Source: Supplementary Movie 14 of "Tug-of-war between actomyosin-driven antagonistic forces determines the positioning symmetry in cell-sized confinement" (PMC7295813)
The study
The authors enclose metaphase Xenopus egg extract in water-in-oil droplets, flattened between PDMS-coated glass, and study how actin and myosin affect the position of a "cluster", a single nucleus-like spherical body of accumulated cytoplasmic material including organelles. There are no intact cells; nocodazole blocks microtubule polymerization.

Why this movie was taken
It is a laser ablation test of the actin network between the cluster and the droplet boundary. A UV pulsed laser (349 nm) cut the network there in a droplet whose cluster was approaching the edge. One droplet is shown in a single panel, by spinning-disk confocal at 20 °C. The signal is presumably TMR-LifeAct, which labels actin filaments, in false colour (dark purple low, white high). The white lines and the arrow labelled "Laser ablation" are overlays marking the cut at 0:00. The printed clock is minutes:seconds, 0:00 to 8:10; the frame interval is not stated. The scale bar is probably 50 µm, as in the matching figure.

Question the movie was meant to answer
Does cutting the actin network between the cluster and the droplet boundary change the cluster's position or the nearby actin signal, and how do they behave over the following minutes?

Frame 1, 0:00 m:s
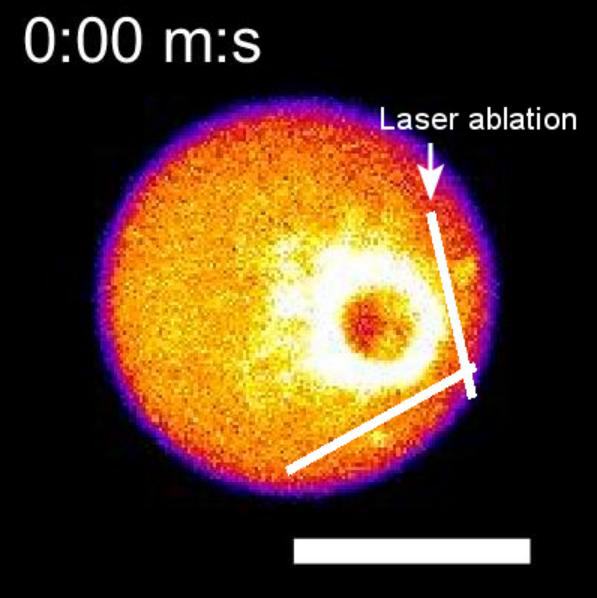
This droplet holds a minimal cytoplasm: metaphase frog egg extract with no cell membrane, and with nocodazole blocking microtubules, so actin and myosin are the main candidates for moving anything. In such extracts, actin filaments assemble continuously and myosin pulls them into a contracting network that sweeps organelles and other material inward, building the cluster. Actin bridging the cluster and the droplet boundary could transmit myosin's pull and drag the cluster outward, while contraction and flow of the bulk network could hold it near the middle. Cutting the network on the near side tests the first idea: if that actin is under tension and pulling, the cluster should move back toward the centre.

The cluster already sits well off-centre, leaving only about 10 µm of extract between it and the nearest boundary if the bar is 50 µm. LifeAct, presumably the label, reports a dense actin shell around a dimmer core, where packed organelles probably exclude filaments. The actin is lopsided: a ragged, actin-rich zone trails into the larger side of the droplet, while the narrow gap holds less signal apart from small bright patches near the boundary, possibly local actin accumulations. The two marked cuts cross this gap. One frame cannot show motion or tension, so this is the reference state.

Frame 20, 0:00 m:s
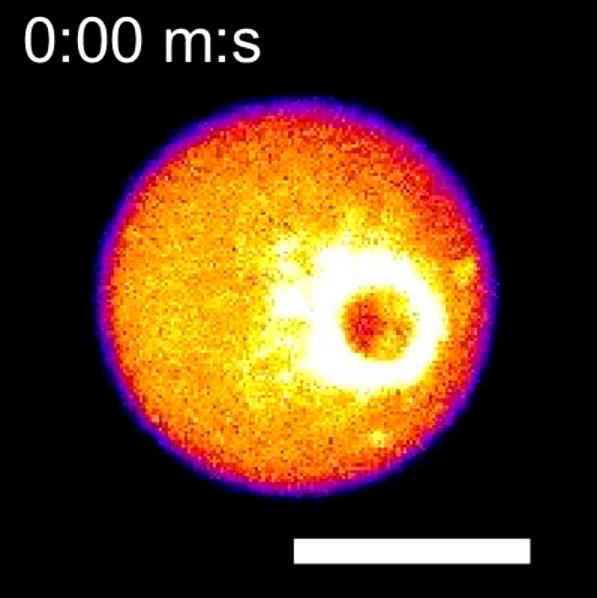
The system has not visibly changed: the clock still reads 0:00, and the cluster, its actin shell and the droplet boundary match the previous frame down to the noise, so this is probably the same image with the cut markings removed. It therefore says nothing yet about recoil or about how much tension the network held.

With the markings gone, the target is clearer. LifeAct signal runs without a break from the dense shell across the narrow gap, falling off toward the boundary, so filaments could mechanically link the two, although this signal cannot show whether they are connected or under load. Both small actin-rich patches lie on the boundary side of the marked cuts, which would separate them from the cluster. If they are sites where the network grips the edge, which is a guess, cutting there should release the outward pull. No dark, filament-poor slit is visible, so this frame gives no evidence of the cut itself.

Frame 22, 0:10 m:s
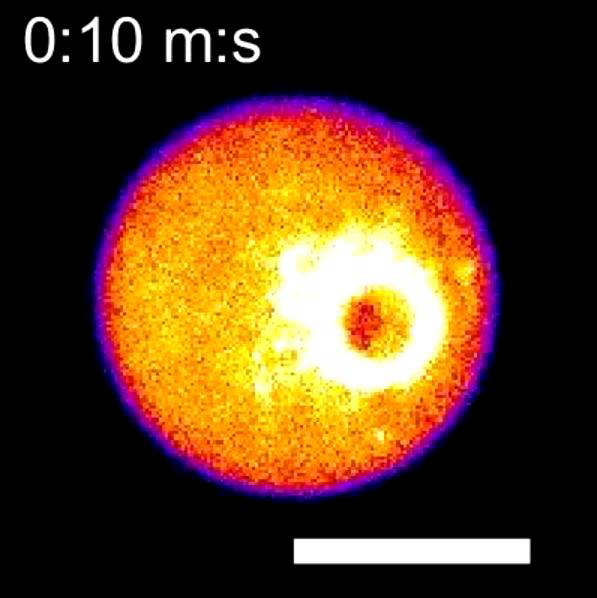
Ten seconds after the cut, the cluster has not recoiled: its core and the shell edge facing the near boundary are essentially where they were. Cutting a strongly stretched elastic link should give a quick jump, so either little elastic tension was stored there, the cut was incomplete, or drag in the viscous extract makes any response slow. LifeAct shows no filament-poor slit in the gap, and both boundary patches persist, so the cut itself remains unconfirmed; rapid actin reassembly could have refilled it.

The actin has changed mainly on the opposite, bulk-facing side. Separate actin-rich patches beside the shell are now joined to it in a broader, lobed mass, and the shell's upper flank has thickened. Myosin is probably condensing the network there and drawing it toward the cluster, though local assembly would look similar and the saturated signal hides how much actin was added. This remodelling may be ongoing rather than caused by the cut.

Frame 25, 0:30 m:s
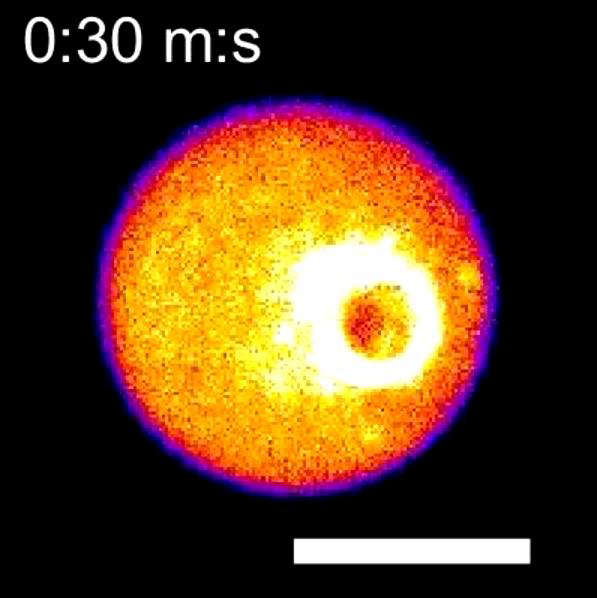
The bulk actin network is contracting onto the cluster, and the cluster is still holding its place. On the side facing the larger part of the droplet, the lobed actin mass has compacted: its holes have closed, and its outer edge has drawn in by roughly 3 µm in 20 s, if the bar is 50 µm. A separate patch below it also steps inward. This supports the earlier idea of myosin drawing actin inward, since assembly alone would not easily explain a retreating edge, although disassembly there could contribute.

The core has not measurably shifted toward the centre, so half a minute after the cut there is still no recoil. In the gap, the shell's edge looks marginally thinner, close to the noise. The upper boundary patch persists beside the edge rather than flowing inward, which fits a local attachment but does not prove it. The lower patch has become more diffuse, perhaps through filament turnover or by leaving focus.

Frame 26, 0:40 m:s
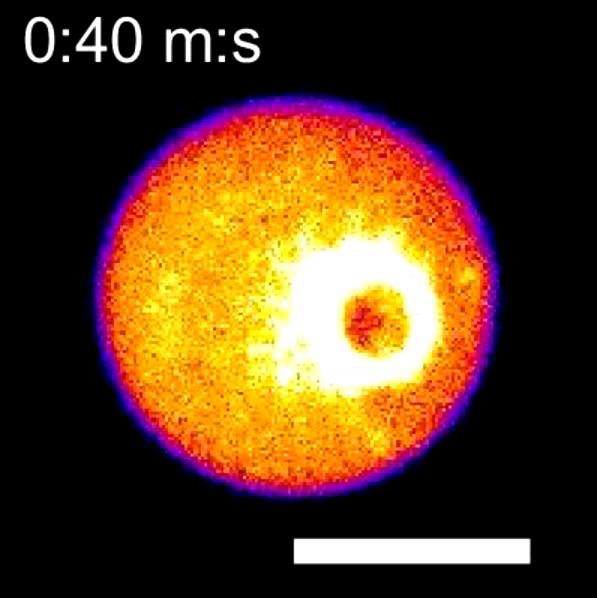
The bulk network is still feeding actin into the cluster's shell, but more unevenly. On the bulk-facing side, the shell's smooth halo has broken into short, roughly radial actin-rich projections, while the solid mass behind them has held its position. Myosin may be gathering filaments into strands as it pulls them in, a common outcome in contracting networks, although uneven assembly could look similar.

On the cut side, the shell's outer edge has drawn back by just under 1 µm, if the bar is 50 µm, and LifeAct has dimmed just below the cluster, toward the boundary. This supports the marginal thinning noted earlier. The core has barely moved, so the shell is probably losing or retracting filaments there rather than the whole cluster recoiling. The upper boundary patch stays in place but is fainter, and a weak actin streak now extends from below the cluster toward the lower patch, so some near-side actin persists or is re-forming.

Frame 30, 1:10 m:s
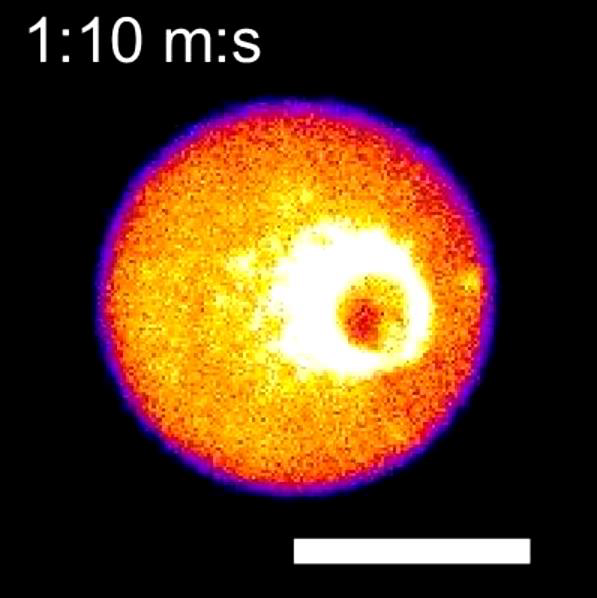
The actin shell is being redistributed toward the droplet's middle, and the cluster has begun to give way slightly in the same direction. Below the core the shell has thinned markedly, its outer edge withdrawing by roughly 3–5 µm (assuming a 50 µm bar), while the solid actin mass on the bulk side has spread a few micrometres toward the droplet centre. The core's outline shifts only about 1 µm the same way, spread over the 30 s, and its darkest part by about 0.3 µm, too little to call sustained recentering and partly explained by the shell thickening on one side and thinning on the other.

With the near-side link cut, contraction of the bulk network could now be winning the tug-of-war. The slow, delayed response suits active pulling against drag better than elastic recoil. New assembly or incoming patches could also widen the bulk-side mass, so its advance cannot be read as simple inward contraction. The upper patch stays at the boundary and is bright again instead of following the shell, while the streak toward the lower patch has faded, consistent with a weakened connection but not proof of one.

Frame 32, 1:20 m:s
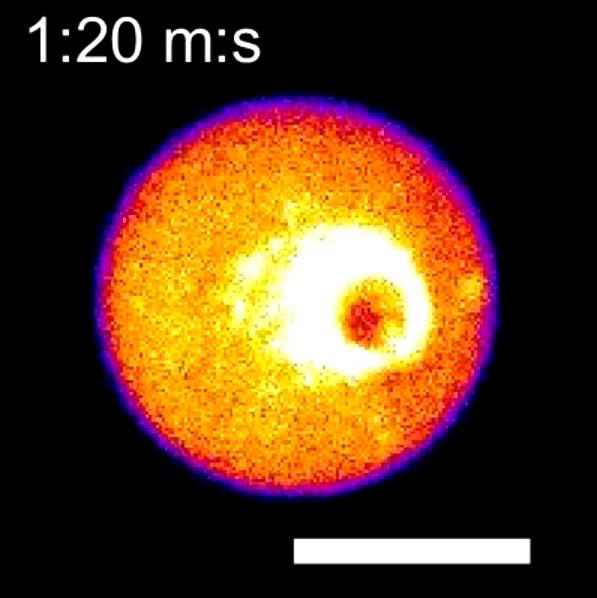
The actin network on the bulk side is compacting again, but the cluster is not moving further with it. The ragged outer edge of the solid actin mass has drawn in toward the core by about 2–3 µm (assuming a 50 µm bar), the small gap in its upper part has filled, and the shell's upper outline is smoother. Farther out, actin-rich patches have brightened and now stand apart from the mass. This fits a cycle in which filaments assemble into patches and myosin then pulls them in, although turnover at the mass's edge could contribute.

The core and the shell edge facing the near boundary hold the positions they had at 1:10, so the small inward shift has neither grown nor reversed. Compaction alone therefore gives no further recentering over these 10 s, perhaps because drag or remaining attachments resist it. The upper boundary patch is dimmer but stays beside the edge, and no clear actin bridge has re-formed.

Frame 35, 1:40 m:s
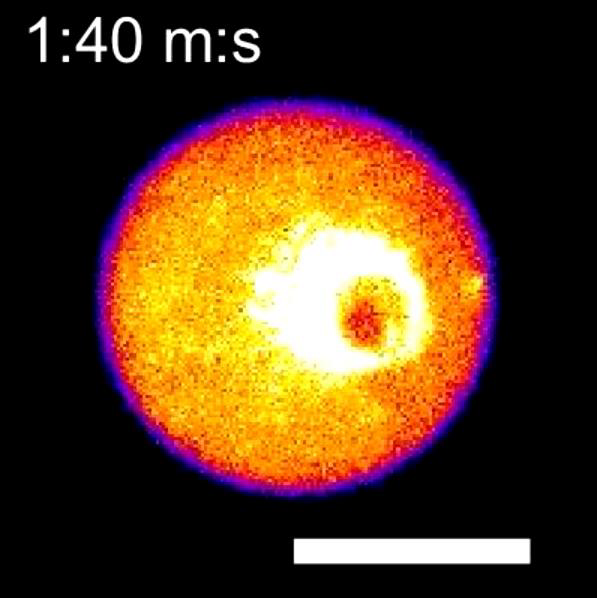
Myosin-driven contraction is probably drawing bulk actin into the cluster's shell, and this interval gives the clearest evidence so far. The largest of the detached actin-rich patches travels about 4–5 µm toward the core in 20 s (assuming a 50 µm bar), at a fairly steady pace, and fuses with the shell's bulk-side mass. Following one patch inward supports transport over local assembly alone. The mass now reaches farther into the droplet because it has absorbed these patches, not because its edge was pushed outward. Smaller patches line its upper flank and may be the next to join.

On the cut side, the shell thins slightly and dims just below and beside the core, so actin continues to become lopsided toward the bulk. The core still makes no clear move toward the droplet centre, so this inflow is not yet producing recentering. The boundary patch has become more compact and sits right against the edge, which fits local anchoring there, with no visible bridge back to the cluster.

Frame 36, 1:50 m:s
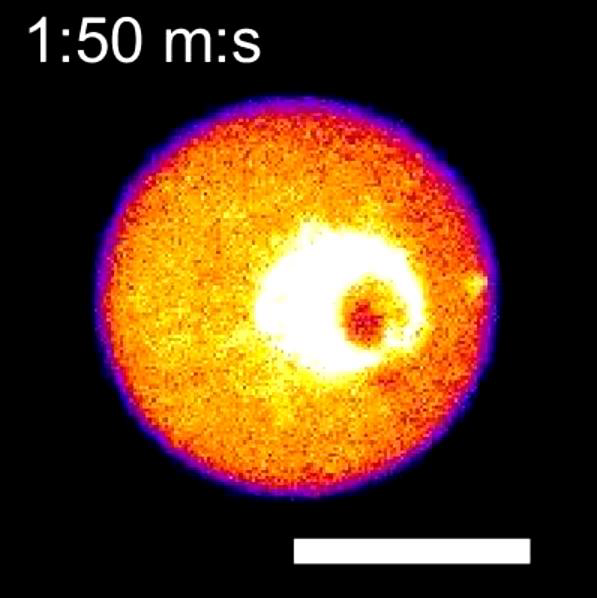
The small actin-rich patches that lined the upper flank of the bulk-side mass have now merged into it, as the last note anticipated. In 10 s the mass has changed from a ragged, holed fringe to a nearly smooth, rounded body, and its outermost tips have drawn in by roughly 1–2 µm (assuming a 50 µm bar). Closing holes and a retreating edge together fit myosin compacting freshly captured network, although assembly could have helped fill the holes, and saturation hides any remaining internal structure.

On the cut side, the shell keeps losing actin: its outer edge draws back by about 1 µm, and LifeAct dims in the extract just below the core, toward the boundary. The core itself stays where it was, so the shell is becoming more lopsided without the cluster recentering. The boundary patch remains at the edge with no visible bridge to the shell, so nothing here indicates that the near-side link has been rebuilt.

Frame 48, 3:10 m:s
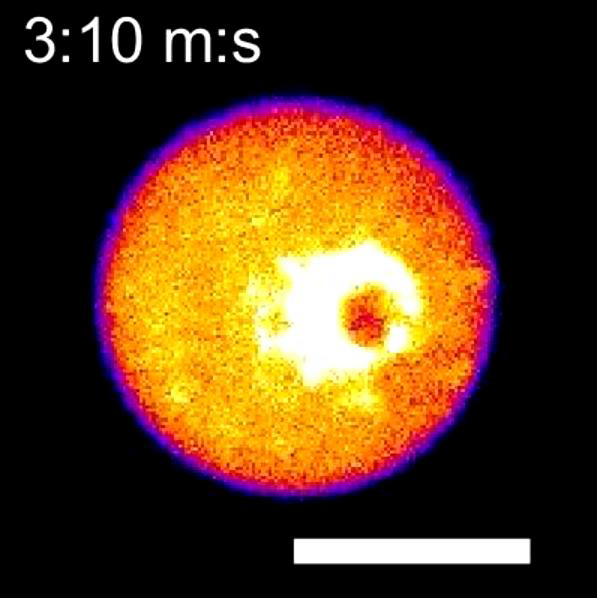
The bulk-side actin mass first shrinks, then captures a new set of patches, which fits repeated rounds of assembly and myosin-driven contraction rather than one response to the cut. Its solid edge withdraws about 6 µm toward the core (assuming a 50 µm bar), so the shell is now less lopsided than the last note described. Compaction and filament disassembly probably both contribute, since saturation hides any gain in density. Meanwhile, separate patches brighten farther out; one travels about 8 µm inward in 40 s and joins the shell, leaving the spiky outline now visible.

The core stays put throughout, so more than three minutes after the cut neither recoil nor sustained inflow has recentered the cluster. Near the cut, the shell's rim has opened beside the core, leaving a compact actin spot. The boundary patch fades to a faint wedge, weakening the idea of a stable anchor. A new patch appears below the cluster, so actin may be re-forming there, but no clear bridge reaches the boundary.

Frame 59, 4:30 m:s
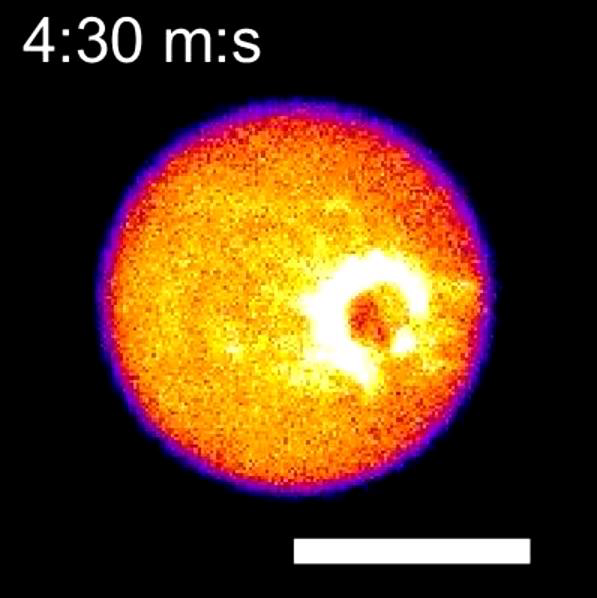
Actin is rebuilding a link between the cluster and the nearby boundary. From about 3:40, the faint wedge at the boundary brightens and extends inward; by 4:10 a thin actin streak reaches the upper part of the shell, and it is still there at 4:30. Regrowth at this site revives the anchor idea that the last note judged weakened. A second actin-rich patch now lies in the gap below it.

The cluster is drifting outward. The shell's near rim, its compact actin spot and the core's bulk-facing edge all move about 1–2 µm toward the boundary (assuming a 50 µm bar), opposite to recentering, while the droplet edge stays put. Myosin pulling along the new bridge could explain this, but a streak does not show tension, and the core is already creeping outward by 3:30–3:40, before the streak visibly reaches the shell. Fine filaments too sparse to see may connect earlier, or the inward pull may be weakening: the bulk-side mass withdraws about 5 µm at a fairly steady pace from 3:20 and becomes a thinner crescent. Compaction and filament disassembly may both contribute, and inflow no longer seems to keep pace with what is lost.

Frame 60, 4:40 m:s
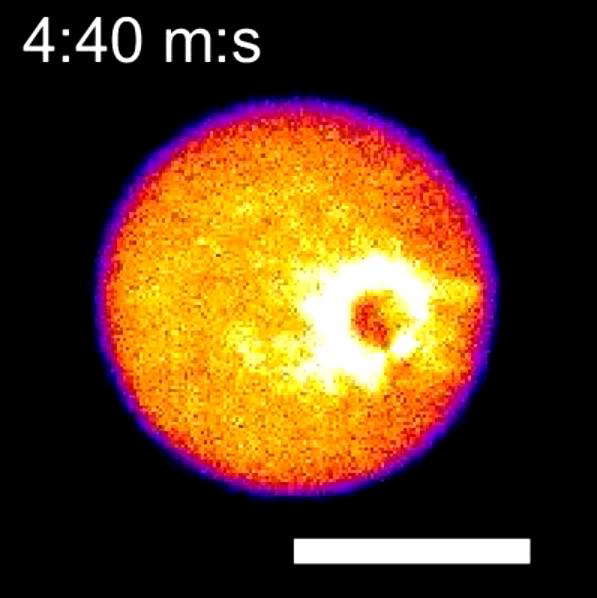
Actin is thickening the rebuilt bridge between the cluster and the nearby boundary. The thin streak of 4:30 is now a broader, brighter band running from the upper shell to the droplet edge, so regrowth at this site is persisting. LifeAct cannot tell whether filaments are assembling there or being gathered into a bundle, or whether the band is pulling.

The shell is also closing around the core. Its near rim extends down toward the compact spot, narrowing the opening between them, while fresh actin fills out the bulk side below the core and new patches brighten beyond it. Bulk delivery therefore continues, fitting another round of patch assembly and probable myosin-driven capture, although the bulk-side mass regains only about 1 µm.

The core keeps drifting outward, by about 0.5–0.9 µm toward the boundary in these 10 s (assuming a 50 µm bar). The droplet itself has not moved: its outline looks slightly larger on every side because this image is brighter, and its centre is unchanged. The drift coincides with the thickening bridge, which fits a pull along it, but the shell is being remodelled at the same time.

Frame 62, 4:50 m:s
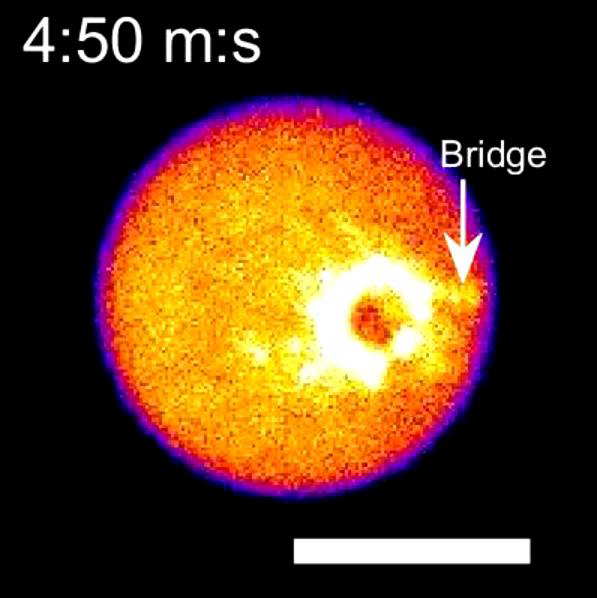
The rebuilt actin bridge persists between the cluster and the nearby boundary, and the authors now mark it as "Bridge", but it has stopped thickening. LifeAct in it is slightly weaker and more uneven than at 4:40, with a brighter portion beside the boundary and a narrower neck toward the shell. Filament turnover or bundling could produce this, and so far the link does not demonstrably pull: the core stays in place and the shell's near rim advances by at most about 0.5 µm, close to the noise.

On the bulk side, the network is condensing again. The shell's ragged outer fringe draws in by roughly 2 µm (assuming a 50 µm bar), while diffuse actin farther out resolves into smaller, compact patches and a faint strand appears above the shell. This fits another round of myosin-driven contraction, with some disassembly possible. The compact spot near the cut again stands clear of the rim, so the shell closure described at 4:40 has not continued.

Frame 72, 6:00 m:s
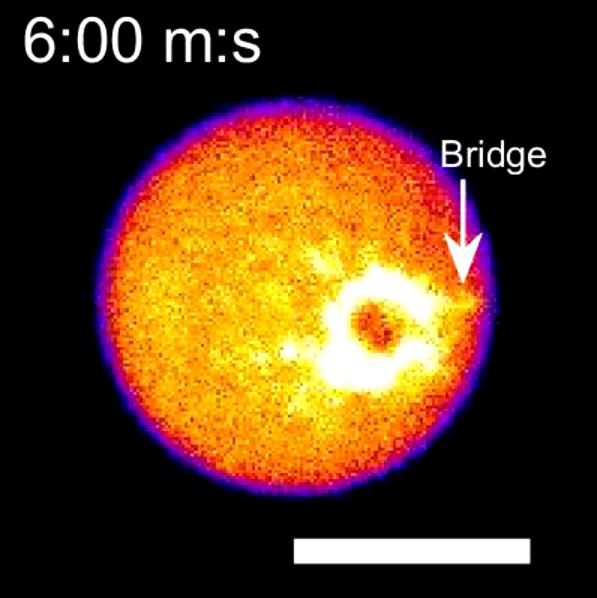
The rebuilt bridge is probably pulling the cluster toward the near boundary, slowly. The shell tapers into the bridge as a pointed arm, most clearly around 5:40–5:50, and its near rim ends roughly 2–3 µm closer to the boundary (assuming a 50 µm bar) while the droplet edge beside it hardly moves. The core follows by about 1.5 µm, roughly 1 µm of it outward and a similar amount along the boundary, and its upper, lower and bulk-facing edges all shift, so the cluster is being carried and not just reshaped. Myosin pulling along the bridge fits the tapered shape, but filament growth from the shell could also extend the arm, and a weakening inward pull could let the core drift.

The compact spot near the cut has merged into a second arm below, leaving the shell open between the two. On the bulk side, the shell's edge withdraws by about 3–5 µm, while new patches and a transient strand form beyond it, so assembly and probable contraction continue there even as the shell becomes weighted toward the near boundary.

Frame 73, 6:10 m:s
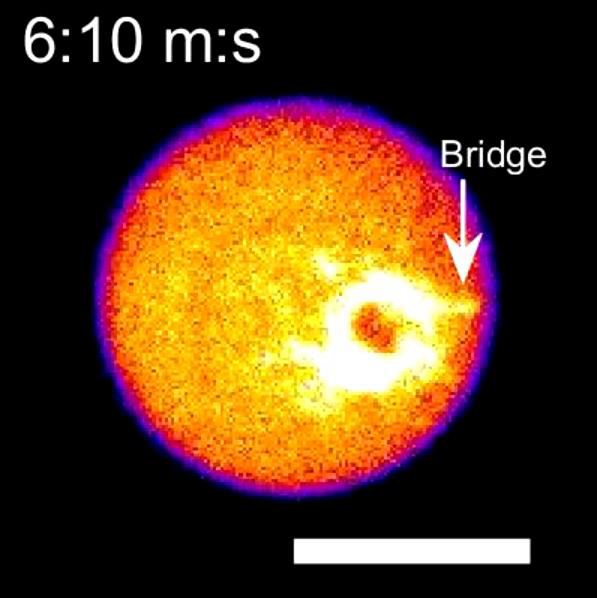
Actin is strengthening the rebuilt bridge, but the cluster does not move with it over these 10 s. LifeAct in the bridge is brighter and more continuous from the shell's upper arm almost to the droplet edge. New assembly or gathering of filaments into a bundle would both do this. The core and the tip of the shell's dense arm hold their positions to within about 0.5 µm (assuming a 50 µm bar), so the pull suggested at 6:00 is not confirmed here. Any tension in the link may be balanced by drag or by the bulk network.

That bulk network is still delivering actin. The patch above the cluster brightens and steps about 2 µm toward the shell, whose upper outline draws in by roughly 1 µm. The separate patch on the lower bulk side is now joined to the shell as a pointed arm. Inward steps and merging fit continued myosin-driven capture, with local assembly probably adding signal.

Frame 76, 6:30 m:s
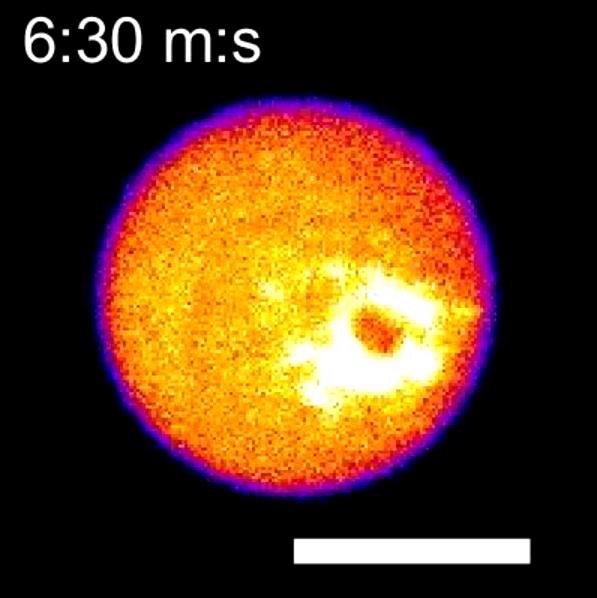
Actin in the bridge is becoming looser while still linking the cluster to the nearby boundary. LifeAct there is less continuous than at 6:10 and more diffuse by 6:30, but the band still reaches the droplet edge. Filament turnover may be outpacing bundling, so the strengthening just described has not continued.

The core shifts about 1 µm toward the boundary and along it (assuming a 50 µm bar), and the lower near-side arm thickens and advances by a similar amount. The upper arm's tip, which meets the bridge, hardly moves. This weakly fits a continued outward drift, but does not single out the bridge as the source of force.

On the upper bulk-facing side, the shell thins and leaves the upper arm as a straighter bar, probably through filament disassembly or redistribution. The patch above it moves another 1.5–2 µm inward but fades, while the lower bulk-side arm brightens and compacts, so capture and turnover proceed unevenly around the shell.

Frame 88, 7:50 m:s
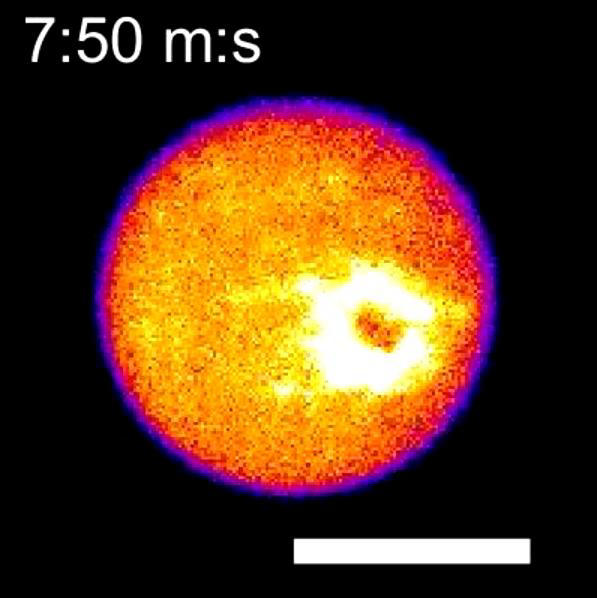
The cluster's actin shell is renewing itself on the bulk side, while the cluster stays near the boundary. The lower bulk-side arm first draws in and merges into a compact mass by about 7:00. The upper bulk-facing side stays thin and broken until about 7:10, then diffuse actin beside it brightens into patches that fuse into a thick, nearly continuous shell by 7:50. Much of this brightening happens close to the shell, so local filament assembly probably contributes strongly, with myosin then compacting the new network. A fresh strand and a separate patch extending into the bulk suggest another round is beginning.

The bridge persists but fluctuates, with a compact spot near the boundary around 7:10–7:20 and a broader wedge at 7:50. The outward drift slows to a stop: the core creeps about 0.5 µm farther until roughly 7:20 (assuming a 50 µm bar), then its darkest part slips back about 1 µm, mostly along the boundary, as the bulk-side shell refills and the lower near-side arm withdraws about 3 µm. Renewed contraction on the bulk side could cause this small reversal, although the core's bulk-facing edge hardly moves back, so shell remodelling may explain it. The bridge may help hold the cluster off-centre, but these frames do not show that it bears tension.

